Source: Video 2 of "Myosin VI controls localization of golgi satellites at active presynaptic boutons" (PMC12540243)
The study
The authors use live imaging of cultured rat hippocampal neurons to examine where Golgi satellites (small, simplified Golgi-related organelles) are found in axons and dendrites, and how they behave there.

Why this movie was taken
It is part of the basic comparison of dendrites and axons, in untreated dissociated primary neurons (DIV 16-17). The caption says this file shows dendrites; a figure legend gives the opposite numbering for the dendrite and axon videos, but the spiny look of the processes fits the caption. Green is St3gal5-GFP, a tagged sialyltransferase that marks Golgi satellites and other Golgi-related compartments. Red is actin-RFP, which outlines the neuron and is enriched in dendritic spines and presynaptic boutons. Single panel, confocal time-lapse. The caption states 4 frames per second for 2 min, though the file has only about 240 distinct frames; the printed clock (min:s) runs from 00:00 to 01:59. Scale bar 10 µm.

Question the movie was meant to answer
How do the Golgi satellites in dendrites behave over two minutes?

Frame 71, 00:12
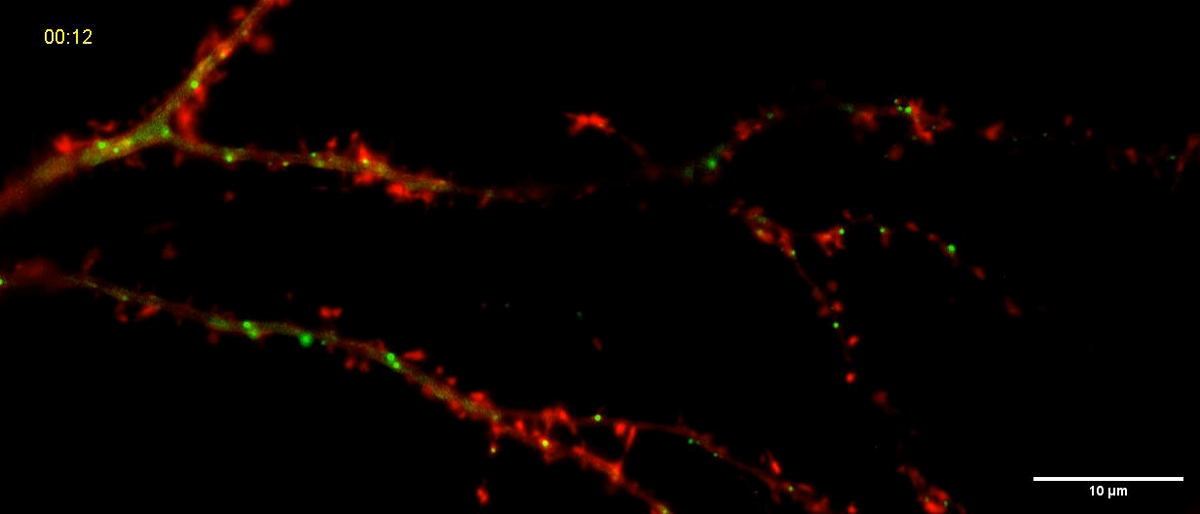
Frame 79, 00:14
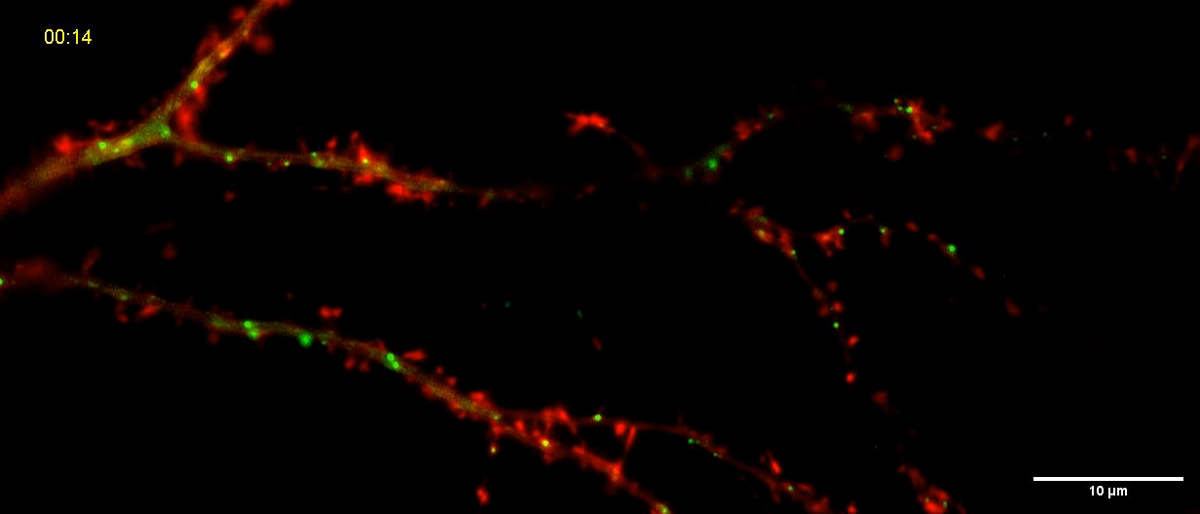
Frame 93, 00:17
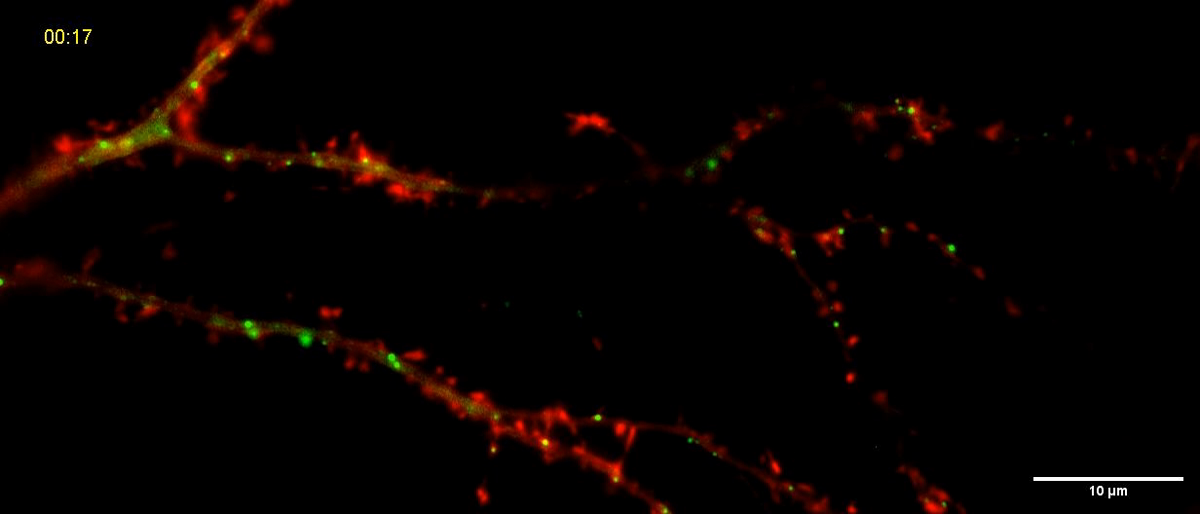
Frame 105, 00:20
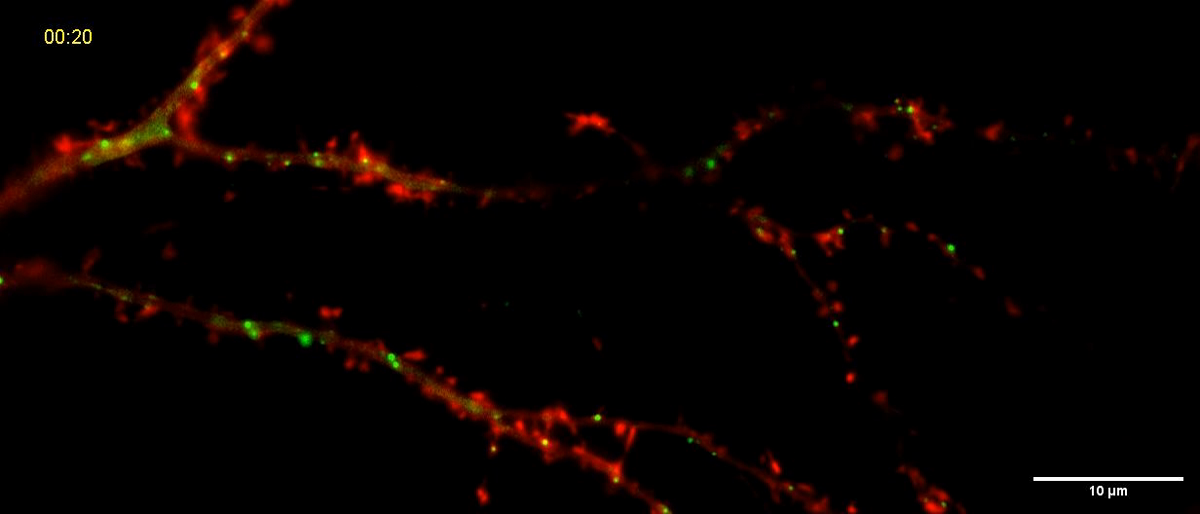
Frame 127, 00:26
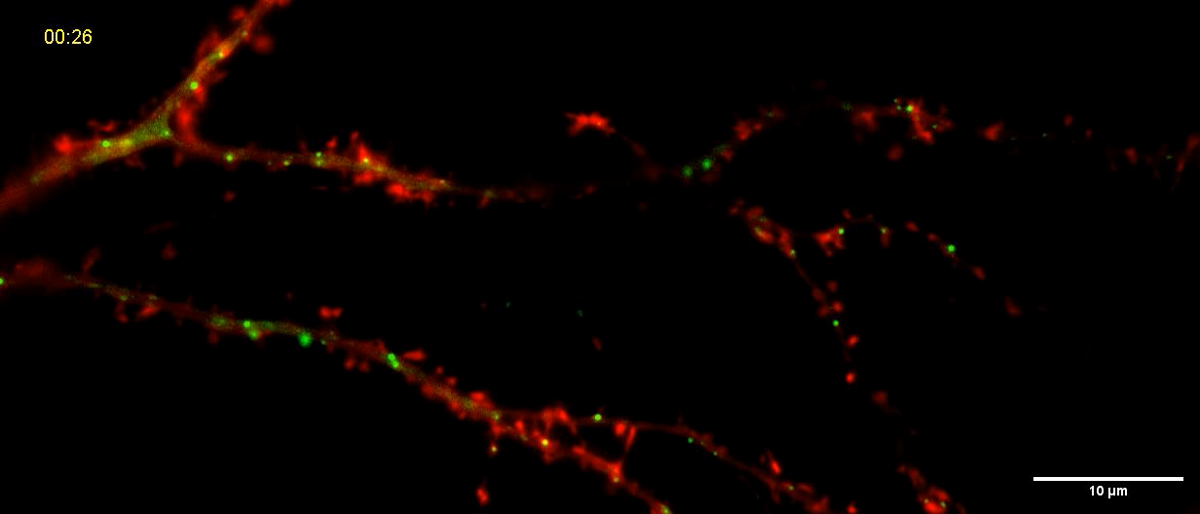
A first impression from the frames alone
Mobile carriers repeatedly pause close to parked satellites. Several independent stops occur about 1 µm or less from a stationary satellite: the trunk carrier pauses just beyond it at about 00:12 and then on its other side at 00:17-00:19; the ascending-branch punctum stops just inward of its parked satellite at 01:25, waits there again after 01:39, and rests just beyond it from 01:45 to 01:54; the slow thinner-branch punctum stalls among resident spots at 00:41-00:46. Other carriers pass without stopping, so a satellite is not simply a roadblock. Satellites may mark zones where carriers can dock, exchange cargo or switch motors, or both may respond to a shared feature such as a microtubule end or ER contact. Chance is possible in a short shaft that contains many satellites.

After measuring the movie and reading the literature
Stops near parked satellites match chance
In this one movie, moving Golgi-marked dots do stop beside parked ones, but only 19 of 40 stops were within 1 µm of a bright parked dot, about what random positions on the same crowded shafts give (20.6).

The test this claim needs came out against it. In one movie of dendrites, 19 of 40 carrier pauses lay within 1 µm of a bright parked satellite, where shifting each track's pauses along its own span predicts 20.6 (p=0.78). Fainter satellites gave 20 of 40 against 23.7, and 29 of 40 against 30.0. Twelve settings of brightness, speed and pause length gave no excess. Reversals agreed: 9 of 19 within 1.05 µm, null 56%. Carriers were not slower near satellites than far from them.

The stops themselves are seen. Dendritic shafts carry a parked satellite every 2-5 µm, and mobile puncta run, stop and turn among them. The trunk carrier halts at 00:12 about 1 µm from a resident, and equally close to a second one. A carrier on the ascending branch stops 1.1-1.5 µm inward at 01:25. Around 01:40 one waits 1.35 µm inward, crosses, and rests 0.9 µm outward. The thin-branch carrier stalls 0.6-0.8 µm from two residents at 00:41-00:46, but its longest stop, 35 s, is 1.6-1.8 µm from the nearest bright one. The trunk stop at 00:17-00:19 is 1.8-2.0 µm away, not within 1 µm.

Some measurements do not fit pure chance. On the ascending branch 11 of 16 pauses fall in a ring 0.5-1.05 µm from a resident (p=0.008, uncorrected, ring chosen afterwards). Across all paths the ring is only marginal at the strictest speed cut-off (p=0.042-0.06) and otherwise not significant. Pauses within 0.5 µm are too few (4 of 40 against 9.4, p=0.036). I attribute this to unresolved overlapping puncta, without proof. Both effects vanish with a looser speed cut-off. Pauses came from only 12 tracks, and power for a docked minority of 20-30% was 0.35-0.57 at best.

Cause is untested: no microtubule, ER or cargo channel exists, and the averaged actin signal, not raised at pauses, cannot resolve shaft patches. No other movie offers a dendrite replicate.

The source paper shows this thin-branch track and counts dendritic pauses in Fig. 3, and tests pause positions against axonal boutons in Fig. 4. All six figures were viewed (also); none relates pauses to parked satellites. The nearest other paper opened, PMC6669925, shows dendritic lysosomes stalling at actin patches. Real stops, then, at distances that chance explains in this movie; a rare or single-site docking remains possible.

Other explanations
1) Satellites are docking or exchange zones (about 10%). For: ring enrichment on one path; one carrier waits inward and then rests outward of the same satellite. Against: 19 of 40 vs 20.6. Cargo exchange is untested. A docked minority of 30% or less could be missed.
2) A shared local feature stops both (about 15%). For: the inward ascending site is occupied twice (01:25 and about 01:40); dendritic lysosomes stall at actin patches. Against: averaged red signal at pauses is not raised (ratio 0.98 vs 1.02, p=0.74), though spines dominate that average and shaft patches cannot be resolved. Also against as an explanation of this finding: there is no overall association to explain.
3) Tracking artefact (contributes, not a full alternative): probably produces the deficit within 0.5 µm. Restricting to pauses beyond 0.5 µm gives no overall excess (46% vs 39%, p=0.21).
4) Drift or repeated frames as the cause of stops: rejected; other puncta move during them.

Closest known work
Nearest opened: PMC12540243 (the source) counts dendritic pauses and tests pause position, but against boutons in axons. PMC6669925 (opened, passages): dendritic lysosomes stall at F-actin patches, tested against shifted patch positions; same kind of question, different organelle and landmark. PMC8209480 (opened; no passage matched stationary, pause, proximity or docking). Abstract only, not opened: PMC7873188 (axonal vesicle pauses at microtubule ends), PMC10645962 (cargo traffic jams), PMC10662051 (pauses and reversals from opposing motors). Left as new: nothing positive, only an unreported null test of pauses against parked satellites in one movie.

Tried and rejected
Tests the claim needs: (a) pauses vs randomised positions: run, came out against; (b) same with whole-track circular shifts, four pause definitions and the wait at about 01:40 added: run, against; (c) reversals: run, against; (d) speed vs distance: run, no slowing near residents; (e) many dendrites: cannot be run, one dendrite movie; (f) microtubule ends, ER, cargo transfer: cannot be run, no channels. Also tried: ring 0.5-1.05 µm (ascending p=0.008, overall p=0.09 in a check and 0.15; post hoc); power simulation; actin at pauses (null). Limits: hand waypoints, not blinded; several tracks only partly visible; along-shaft distance ignores lateral offset; resident positions taken as time medians although some drift by several pixels.

